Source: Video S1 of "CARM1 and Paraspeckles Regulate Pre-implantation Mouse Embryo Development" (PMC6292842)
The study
The authors deplete paraspeckle (nuclear body) components, the protein p54nrb by siRNA or the long noncoding RNA Neat1 by antisense oligonucleotides (ASOs), in mouse embryos (F1 C57BL/6 x CBA) and follow pre-implantation development.

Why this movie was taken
It is the untreated-gene reference for the two depletion movies (Videos S2 and S3). The zygote was injected with a non-targeting control, plus Gap43-GFP mRNA as a membrane marker of injection. The embryo was filmed from the 2-cell stage onward in a humidified chamber (21% O2, 5% CO2) on a spinning disc microscope. The movie is a single grey panel of transmitted light (DIC in the paper); no fluorescence is shown. Stated interval 30 min, z step 5 µm; no clock is printed. The white bar is unlabelled; the related figure gives 10 µm, but it is unsure that this applies here.

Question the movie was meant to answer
How does a control-injected embryo progress from the 2-cell stage in culture, for comparison with depleted embryos?

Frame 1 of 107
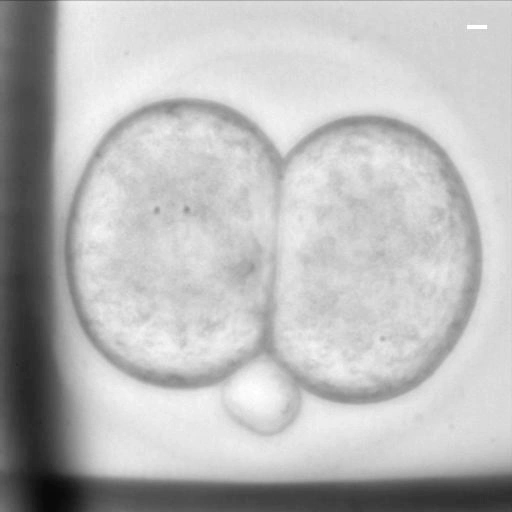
This mouse embryo is at the 2-cell stage, with both blastomeres in the long second cell cycle, probably interphase. They are large and rounded, their cytoplasm is granular, and neither has a cleavage furrow. A paler round zone in one blastomere may be its nucleus, but the focal plane leaves this unsure. The cells press together along a flat contact yet keep deep notches at its ends, so cortical tension still outweighs adhesion, as expected before compaction. The small clear cell in one notch is most likely a polar body, a by-product of meiosis. The faint arc around the embryo is probably the zona pellucida, which holds the blastomeres together.

In mouse embryos generally, the main wave of zygotic transcription starts at this stage, replacing maternal transcripts. Cleavage then divides the cytoplasm without growth; compaction at about the 8-cell stage precedes the separation of inner cell mass from trophectoderm and blastocoel formation. CARM1 methylates histone H3 at arginine 26, favouring pluripotency genes, and the study asks whether Neat1 and p54nrb paraspeckles support this.

If this is the control, as file order suggests, its progress sets the baseline for depleted embryos. Transmitted light will show divisions and shape, but not paraspeckles, CARM1 or Gap43-GFP.

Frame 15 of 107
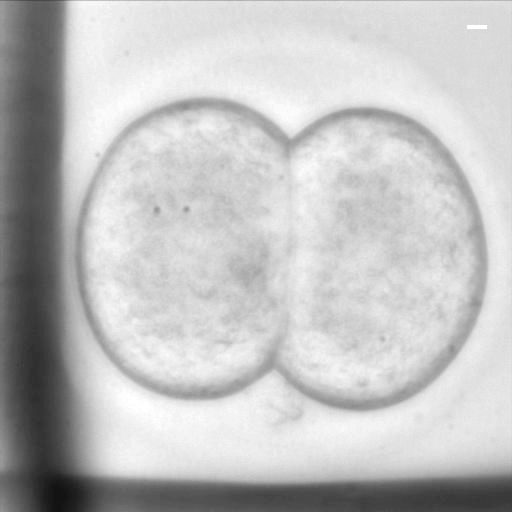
Both blastomeres remain undivided after about 7 h at the stated interval, without a furrow. This fits the long second cell cycle of mouse embryos, with its extended G2; the cycle phase itself is not visible here.

The clearest change is the loss of the presumed polar body. It first rounds up and becomes clearer, perhaps shrinking slightly, then within a single 30 min interval, at 6–6.5 h, collapses to a ragged remnant in the notch. This abrupt loss suggests membrane rupture and death, a common fate for polar bodies and not in itself a sign of embryo damage. The blastomeres stay smooth and intact.

The blastomeres' contact lengthens modestly, mostly early in the interval. Adhesion may have spread, but a slight roll of the embryo could do the same, as the boundary also blurs; the deep notches rule out compaction. The earlier pale zone gains no clear outline, so it is weak evidence for a nucleus. A small darker patch beside the contact in the left blastomere persists throughout; it could be a second polar body above or below the focal plane, or cytoplasmic material. The paired dots stay put while the cell shifts, so they are not nucleoli.

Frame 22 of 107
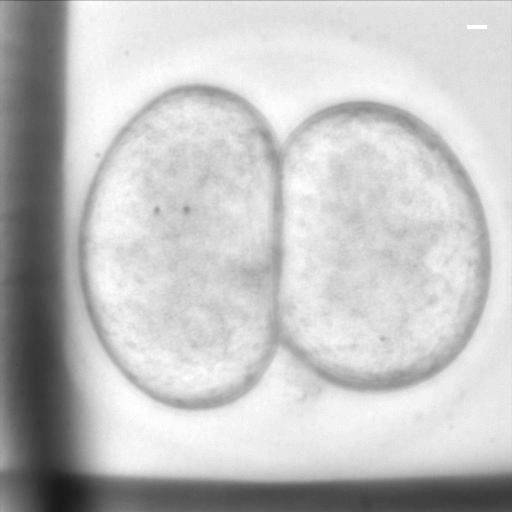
The left blastomere is probably entering mitosis, about 10.5 h into the movie. For roughly the first 2 h of the interval both cells barely change. Over the last hour or so, and fastest in the final half hour, this cell lengthens parallel to the contact and narrows across it. A spindle elongating along that axis in anaphase would do this just before cytokinesis, but neither spindle nor chromosomes can be seen, and no furrow has formed. The other blastomere stays broad and becomes somewhat rounder, so the pair may not be in step; slight asynchrony is common in mouse embryos.

The contact shortens and its notches deepen, reversing the earlier lengthening. Rising cortical tension, as in mitotic rounding, would pull it back. However, the boundary also sharpens as if turned edge-on, so a roll of the embryo could explain part of the change, including some of the apparent elongation. A furrow across the long cell would settle this.

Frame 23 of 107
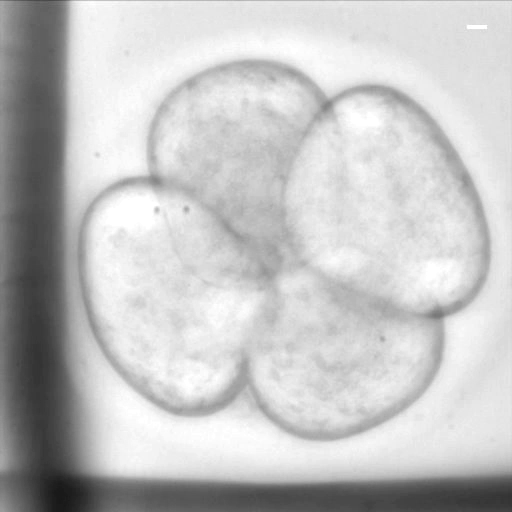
The embryo completes its second cleavage and reaches the 4-cell stage about 11 h into the movie. Both blastomeres divide within one 30 min interval, so furrow ingression itself falls between frames. An actomyosin ring presumably cut each cell after its chromosomes separated.

The left pair of daughters lies roughly along the axis in which their presumed mother had lengthened, which supports anaphase elongation rather than only a roll. The earlier suggestion that the pair might be out of step now looks weak: any lag in finishing division was under about half an hour. The right cell's rounding may have been its own mitotic rounding.

The daughters are smaller and of similar size, as expected from cleavage without growth. Their outlines cross, so they partly overlap in depth, probably in a twisted or near-tetrahedral packing that also shifts the cells within the zona. Each remains smoothly rounded with notches between neighbours, so compaction has not begun. No fragments appear.

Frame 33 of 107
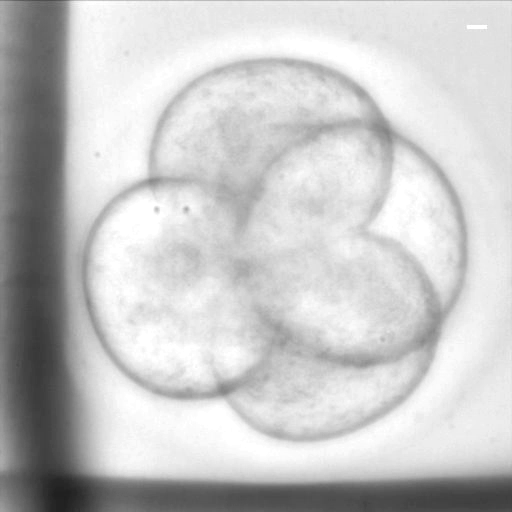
The embryo stays at the 4-cell stage for about 5 h after division, while its blastomeres settle into a more compact three-dimensional packing. The right and left cells round up from their elongated post-division shapes, and the right cell comes to overlap both the upper and lower cells in depth. The lens-shaped areas inside it are bounded by the continuing outlines of those neighbours, so they are overlaps, not new daughters.

Most of this shift happens within the first hour, then slows to a gradual drift. That timing suggests cortical relaxation after cytokinesis, with adhesion and the zona's confinement pushing the cells toward a near-tetrahedral arrangement, supporting the earlier guess. Outer outlines stay strongly curved, so this is packing and not compaction.

A rounded darker zone appears over the left cell by about 12.5 h and has a fairly clear rim near the end of the interval. It could be an interphase nucleus, or polar body material lying above or below that cell, like the dark patch seen at the 2-cell stage; the fainter zone in the upper cell may be a nucleus. With no furrow or fragmentation, the cells are probably in interphase of the third cycle, which typically lasts roughly 10–12 h in mouse.

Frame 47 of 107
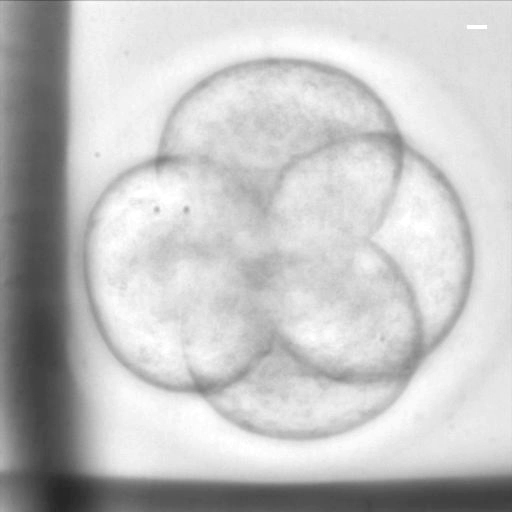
The embryo remains at the 4-cell stage about 23 h into the movie, some 12 h after its last division, so the third cycle is now at or just past the upper end of its usual length in mouse. No furrow has formed, and all four blastomeres stay intact and smoothly curved.

The cluster slowly turns as a group, by a few degrees: the upper cell drifts toward the right one, the right toward the lower, the lower toward the left, and the left toward the upper. The lower cell also slides further across the left cell in depth while its overlap with the right cell narrows. In-plane rotation alone cannot do this, so the embryo tilts or the cells still adjust contacts. Deep outer notches persist, arguing against compaction.

The rounded darker zone over the left cell loses its rim and becomes a diffuse patch during the interval. If it is a nucleus, envelope breakdown before mitosis or a focus shift could explain this; if it is polar body material outside the cell, it has simply moved or tilted with the cluster. A patch that survives the coming division would favour the second reading.

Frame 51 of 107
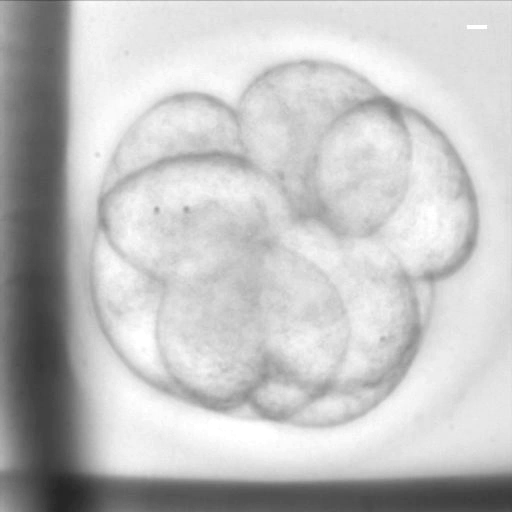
The embryo enters its third cleavage, moving from the 4-cell toward the 8-cell stage at about 24.5–25 h, some 13.5–14 h after its last division. That is slightly beyond the usual third cycle, perhaps because of culture or imaging conditions.

The upper blastomere leads: it broadens, then splits into two by 24.5 h, while the other three still appear undivided. Within the next half hour the right cell has also divided, a new deep notch separating its daughters, and new outlines among the lower and left cells suggest that they divide too. About eight outlines can now be traced, as expected if all four have divided, but overlap in depth keeps the count from being firm. This asynchrony, of up to about an hour, is common in mouse embryos.

The dark patch over the left cell is still present at 24.5 h, and a similar patch lies near the left edge once the new daughters appear. A nucleus would not survive division this way, so it is more likely polar body material lying over the cells. Newly divided cells round up and reshuffle, and notches remain deep: cortical tension still dominates and compaction has not begun. A small rounded outline in the lower notch could be a fragment or crossing cell edges.

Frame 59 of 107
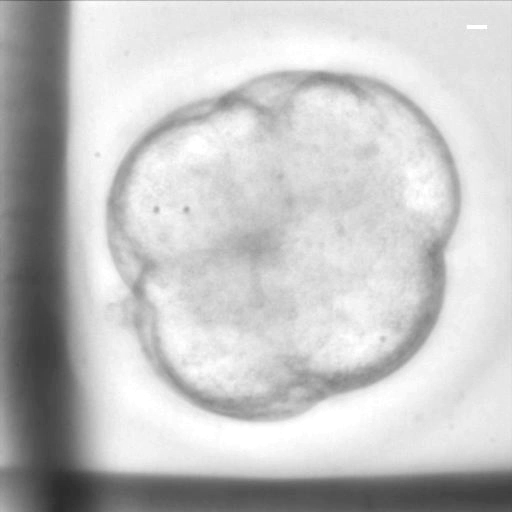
The embryo begins compaction, about 4 h after the third cleavage and 29 h into the movie. In the first 1.5 h the new blastomeres still round up and reshuffle, gathering into four rounded lobes with other cells offset behind them. Two stacked tiers of four would explain this and fit the 8-cell stage, but overlap still prevents a firm count.

Over the next 2 h, the cells flatten against one another: the notches become shallow, the free surfaces merge toward one smooth outline, and the inner cell borders fade. The fading alone could reflect tiers lining up or a focus shift, but shallower notches around the whole embryo support true compaction. In other mouse embryos, E-cadherin adhesion lowers tension at contacts while actomyosin raises it at free surfaces, pulling cells together; neither is visible here.

The small outline in the lower notch is lost in the reshuffle, so it was probably crossing edges. The dark patch over the left cells becomes ragged by 26 h, and by 27 h ragged material stands outside the left edge at that level. It is probably polar body debris carried to the rim as the cells rearranged, which further weakens the nuclear reading.

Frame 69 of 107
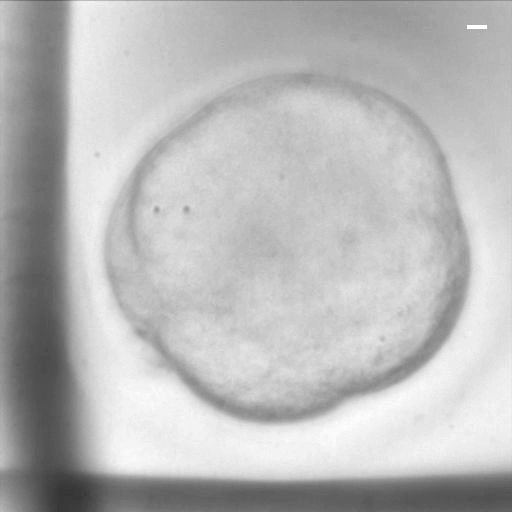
The embryo completes most of its compaction by about 34 h, some 9 h after the third cleavage. Flattening is fastest in the first 2.5 h: the upper and right notches nearly disappear and the inner cell borders fade. It then slows, leaving a nearly continuous surface with shallow dips at the left and lower edges. This persistent smoothing supports the earlier reading of compaction; only the last paling of borders is partly dimmer illumination. Strong cell–cell adhesion and contractile free surfaces probably hold this shape. In other mouse embryos, 8-cell blastomeres also polarise now, preparing for inner and outer cells, but polarity is not visible here.

The crescent at the left is probably a blastomere from the other tier projecting past its neighbour, not an early blastocoel. It widens mainly early on, as the remaining dips and attached debris turn slowly together, opposite to the 4-cell rotation, so the embryo rolls while it compacts. No division is evident, though faded borders could hide one.

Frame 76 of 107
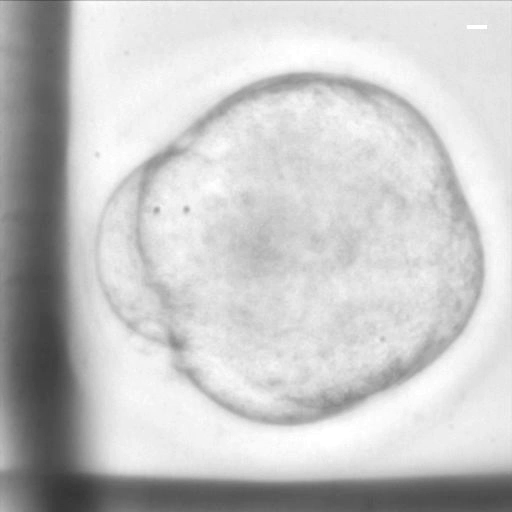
The embryo is probably starting its fourth cleavage, from 8 toward 16 cells, about 37.5 h into the movie and 12.5–13 h after the third. For the first 2.5 h it holds its compacted shape while the lower dip flattens and the crescent at the left slowly narrows. Over the next half hour the crescent disappears into one smooth surface. By the following frame, a rounded lobe projects at the same place, with notches on both sides.

The rest of the outline hardly changes in that last step, so a local shape change is likelier than a roll. A blastomere rounding for mitosis, or a newly formed daughter, would stiffen its cortex and partly peel away from its neighbours; in other mouse embryos such cells transiently loosen compaction. No spindle, furrow or firm cell count is visible. The lobe's paleness leaves a large bleb possible, but its outward position argues against an early blastocoel. Quick reabsorption or new borders would help decide.

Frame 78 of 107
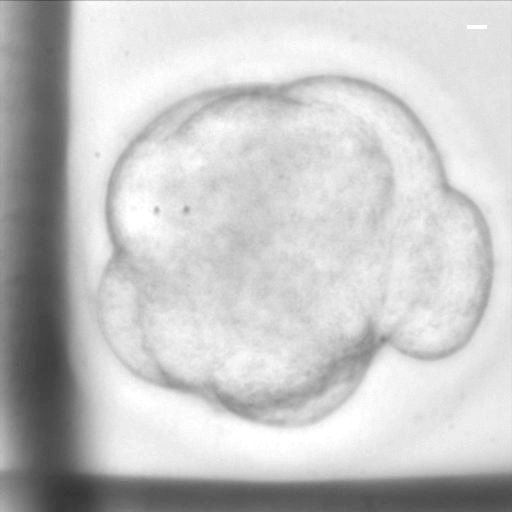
The embryo is most likely well into its fourth cleavage, at about 38.5 h, with mitotic rounding now spreading and temporarily undoing much of the compaction. A second rounded lobe appears on the right within the first half hour. By the next frame it stands out further, with a deep notch beneath it, and further lobes bulge at the upper right and lower edge. The left lobe persists but sits lower and narrower, perhaps because a neighbour has pushed out above it.

Such separate bulges over about an hour, with granular cytoplasm, fit blastomeres dividing slightly out of step, and make the earlier bleb idea unlikely. In other mouse embryos, dividing cells stiffen their cortex and weaken their neighbours' hold, then re-flatten. Some shift could be rolling, but it would not by itself create the new notches. No furrow is clearly resolved and overlapping tiers prevent a count, so which lobes are rounding mothers and which are new daughters stays open. Renewed smoothing would confirm transient decompaction.

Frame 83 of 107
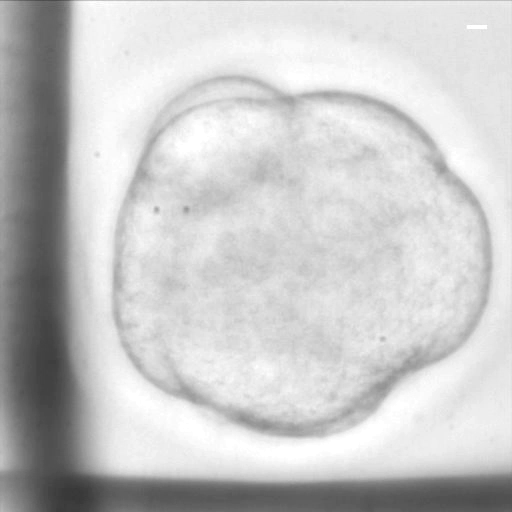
The embryo is re-compacting while its fourth cleavage probably continues, now spread over about 3.5 h, to 41 h. Blastomeres appear to take turns loosening and flattening. In the first half hour the left lobe merges with its neighbours and the deep notch beneath the right lobe opens out. By 39.5 h a granular lobe pops out at the lower edge, then sinks back over about 1.5 h. At 40.5 h another projects at the upper left, beside a briefly outlined rounded cell, and still stands out at 41 h.

This fast-out, slow-in pattern, with the rest of the surface nearly steady, supports transient decompaction. Probably each cell's cortex stiffens for division, then relaxes as E-cadherin contacts spread again; a small roll could add to it. No furrow is resolved, so 8 to 16 cells remains an inference. In other mouse embryos these divisions place the first cells inside, but no inner cell or cavity can be identified here.

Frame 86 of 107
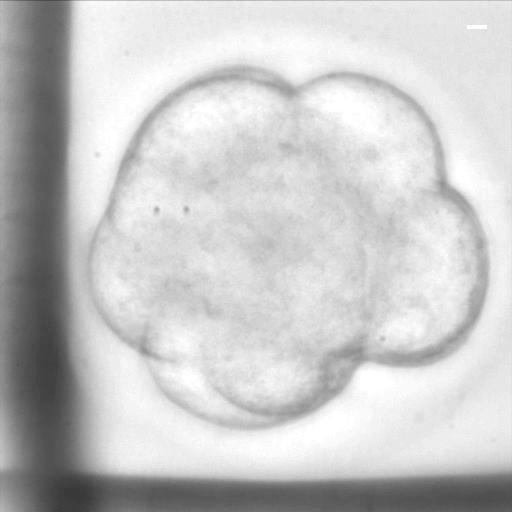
The embryo loosens again, and more broadly than before, between 41 and 42.5 h, so the re-compaction described in the last note did not last. The right side leads: a second rounded outline appears inside the right lobe within half an hour, then moves outward until the two nearly coincide, as if one blastomere bulged out across another. The notch beneath deepens throughout, and the upper right cell rounds up from 42 h. The last half hour is fastest, when lobes push out at the left and lower left and a faint border appears at the base of the right lobe. The upper left lobe instead settles into its neighbour.

This is probably a late cluster of fourth divisions, with stiffened cortices outpulling E-cadherin contacts. Fourth divisions spread over as much as 6 h or more are known from other mouse embryos (PMC2781390), and at about 5 h after the first lobe a fifth cleavage seems too early. Weakening adhesion from culture or imaging stress could look similar, but the cells stay smooth and unfragmented. No furrow or firm count is visible, and no cavity has formed. Prompt re-flattening would favour division.

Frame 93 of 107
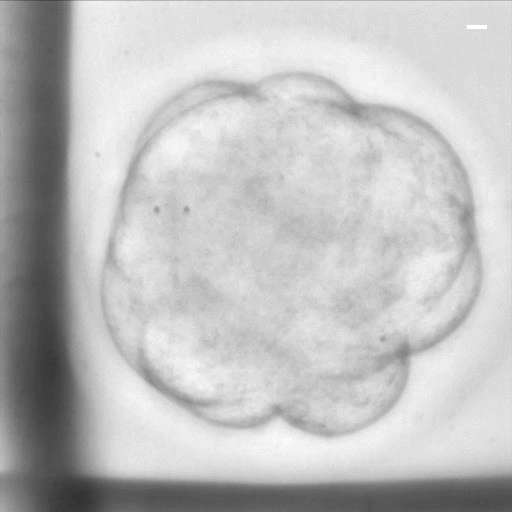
The embryo re-flattens promptly, then becomes more finely lobed by 46 h, probably as its newly divided blastomeres pack together. Within half an hour the deep notch beneath the right lobe opens out and the two upper lobes join under one smooth cap, while a rounded lobe briefly stands out at the lower left before flattening over the next hour. This fast recovery favours division over lasting adhesion failure, probably because cortices relax after mitosis and E-cadherin contacts spread again.

From about 45 h, a granular lobe stands out at the lower edge and shallow, overlapping arcs appear around the rim. Smaller outer cells at different depths would explain these, fitting roughly the 16-cell stage, but no reliable count is possible. The lobe could be a late fourth division or, less likely, an early fifth. The surface notches also turn slowly together, in the same direction as during compaction, so rolling reveals some of these outlines. No blastocoel is evident.

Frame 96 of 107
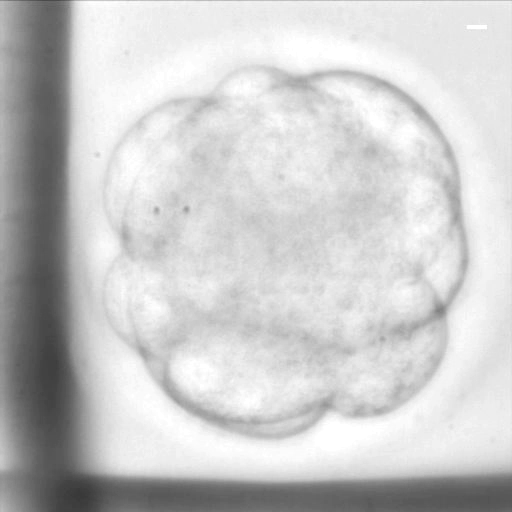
The embryo keeps a many-lobed outer layer while it turns as a unit, and its left side loosens locally between 46 and 47.5 h. The surface notches move together by roughly 20° in the same direction as before, so part of the change is rolling inside the zona. Rolling alone does not explain the left side, where a thin crescent widens into a rounded lobe and, over the last hour, a deep notch opens beside its neighbour. These cells are probably raising cortical tension, either as late fourth divisions or early fifth ones; no furrow is visible.

The granular lower lobe persists for over two hours and protrudes slightly less, so it now looks more like a settled outer cell than a single mitotic rounding. A border running inward from its right notch sharpens, consistent with better-defined cell contacts or a better-aligned focus.

Pale rounded patches stand out under the rim by 47.5 h. They could be nuclei, overlaps or small fluid pockets, but brighter illumination contributes, and no shared blastocoel is evident.

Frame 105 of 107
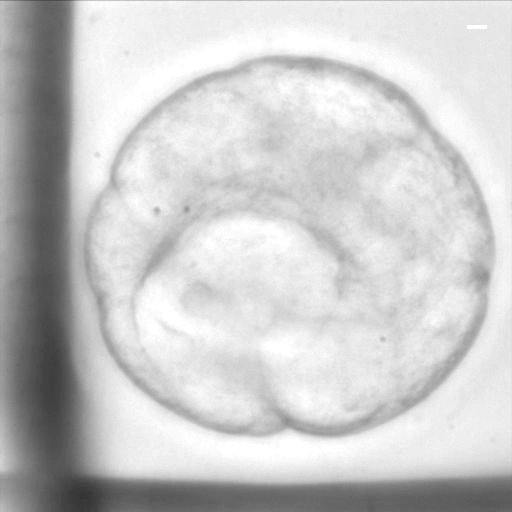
The embryo begins cavitation and becomes an early blastocyst by about 52 h. Until 50 h it becomes more deeply lobed, with a large rounded cell standing out on the left. This is probably the fifth cleavage, though no furrow or count is clear. The turning in the same direction does not stop there but continues through cavitation, by roughly 40° between 50 and 52 h, so the cells around the cavity change place in the view as it grows.

A small, sharply bounded bright patch lies under the lower left rim by 49.5 h and travels with the turning embryo to the lower edge by 51 h, as a fluid pocket between cells might. Separately, by 51 h a much larger bright pocket with internal folds opens beneath the left surface. Within another hour it enlarges into a broad cavity, while the lobes flatten and the outer cells stretch into a thinner, smoother shell. The embryo's projected area grows by about a tenth, or about 5–6% in diameter.

This joint expansion favours a blastocoel over a vacuole in one cell. In other mouse embryos, wild-type lumens open after the first fifth-cleavage divisions (PMC8096435), Na⁺/K⁺-ATPase draws ions and water inward, and many small pockets coarsen into a single cavity (PMC8445475). Cells above the cavity may include inner cell mass, though fate is not visible. One lower notch remains. If this is the control, it reaches cavitation in culture.

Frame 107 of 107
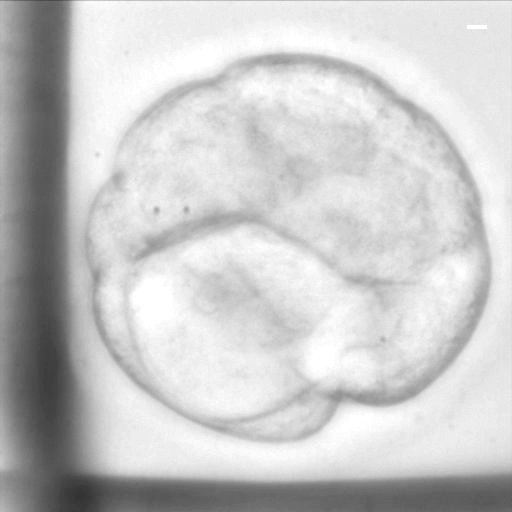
The early blastocyst keeps consolidating its cavity as the movie ends at about 53 h. Within the first half hour the blastocoel extends from the left toward the right side, and its upper border becomes one long, continuous edge against the cell mass above. The embryo itself does not widen further, so fluid is probably being redistributed, or pockets are joining, more than total volume is rising; a tilt bringing more cavity into focus would contribute.

The lower notch shifts and deepens, leaving a thin, lens-shaped outer cell over the cavity, as expected of stretching trophectoderm. A small bright round pocket beside the notch may be unmerged fluid. Notches elsewhere deepen or soften briefly, so the shell is not yet uniformly taut. The cells above probably include future inner cell mass, but no lineage marker is shown.

If this is the control, the baseline is 2-cell to early blastocyst in about 53 h, with compaction and cavitation both achieved; expansion and hatching are not seen.

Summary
The embryo divides its cytoplasm into smaller cells without growth, then uses adhesion, cortical tension and fluid transport to shape a blastocyst. Both blastomeres of the 2-cell embryo divide within one 30 min interval at about 11 h. The four cells pack closely, probably near-tetrahedrally, and begin dividing again at 24.5–25 h, with the upper cell first. From about 27 to 34 h, the presumed 8-cell embryo compacts: notches become shallow and its surface nearly continuous. In other mouse embryos, E-cadherin contacts and actomyosin tension at free surfaces drive this. From 37.5 to about 43 h, blastomeres bulge out and flatten again in turn, probably during the fourth cleavage. More lobes appear by 46–50 h, perhaps partly from a fifth. By 51 h a bright pocket opens and by 52 h it is a broad cavity, probably a blastocoel filled by ion-driven water transport beneath a sealed outer epithelium. The embryo's projected area grows by about a tenth as the cavity opens, but at 53 h it is still an early blastocyst, neither fully expanded nor hatched.

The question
The movie partly answers the question. A presumed control-injected embryo can go from the 2-cell stage to an early blastocyst in about 53 h of culture. Frames 22–23 show the 4-cell transition, frames 47–51 the third cleavage, frames 51–69 compaction, and frames 96–107 the approach to and formation of the cavity. The 8-cell count is inferred from about eight traceable outlines, and later divisions are less certain still, because cells overlap.

The two companion movies, of the same length, support the control reading. One embryo makes its second cleavage at about 17.5–18.5 h and its third at about 37 h; the other at 13–14.5 h and about 32 h. Both compact, but neither has a visible cavity by the last frame. The embryo here is the fastest and the only one to cavitate. Their identities also rest on file order, the embryos' ages at the start may differ, and one embryo each cannot show normal variation. Paraspeckles, CARM1 and lineage are not visible.

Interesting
Divisions seem to lose synchrony: under 30 min apart at the second cleavage, up to about an hour at the third, and perhaps over 5 h at the fourth. A fourth cleavage spread over as much as 6 h or more is known from other mouse embryos (PMC2781390). In the companion embryos even the second-cleavage divisions are 1–1.5 h apart. Cell-cycle lengths may diverge between blastomeres. I am confident for the second, moderately for the third and unsure for the fourth; H2B-reporter lineage tracing would test it. The cycles may also be slow: about 12.5 h separate the third cleavage from the first sign of the fourth, against a 7 h 8-cell stage in wild-type embryos of another imaging study (PMC8096435), so culture or imaging conditions may matter even in a control.

Compaction is repeatedly and locally undone between 37.5 and 42.5 h, then largely recovers within 0.5–1.5 h (frames 76–93). Mitotic cortical stiffening probably outpulls adhesion: in other 8-cell embryos, dividing blastomeres round up and bulge out of the compacted mass (PMC2781390). Imaging stress is possible. I am moderately sure; imaging chromosomes, E-cadherin and myosin together, at lower light dose in some embryos, would separate these.

The cavity enlarges while the outer layer remains notched (frames 105–107), so fluid accumulation may not require a uniformly taut shell. The notches are clear, but the sealing is a guess. Extracellular dextran could test permeability, and ouabain could test whether Na⁺/K⁺-ATPase drives filling.

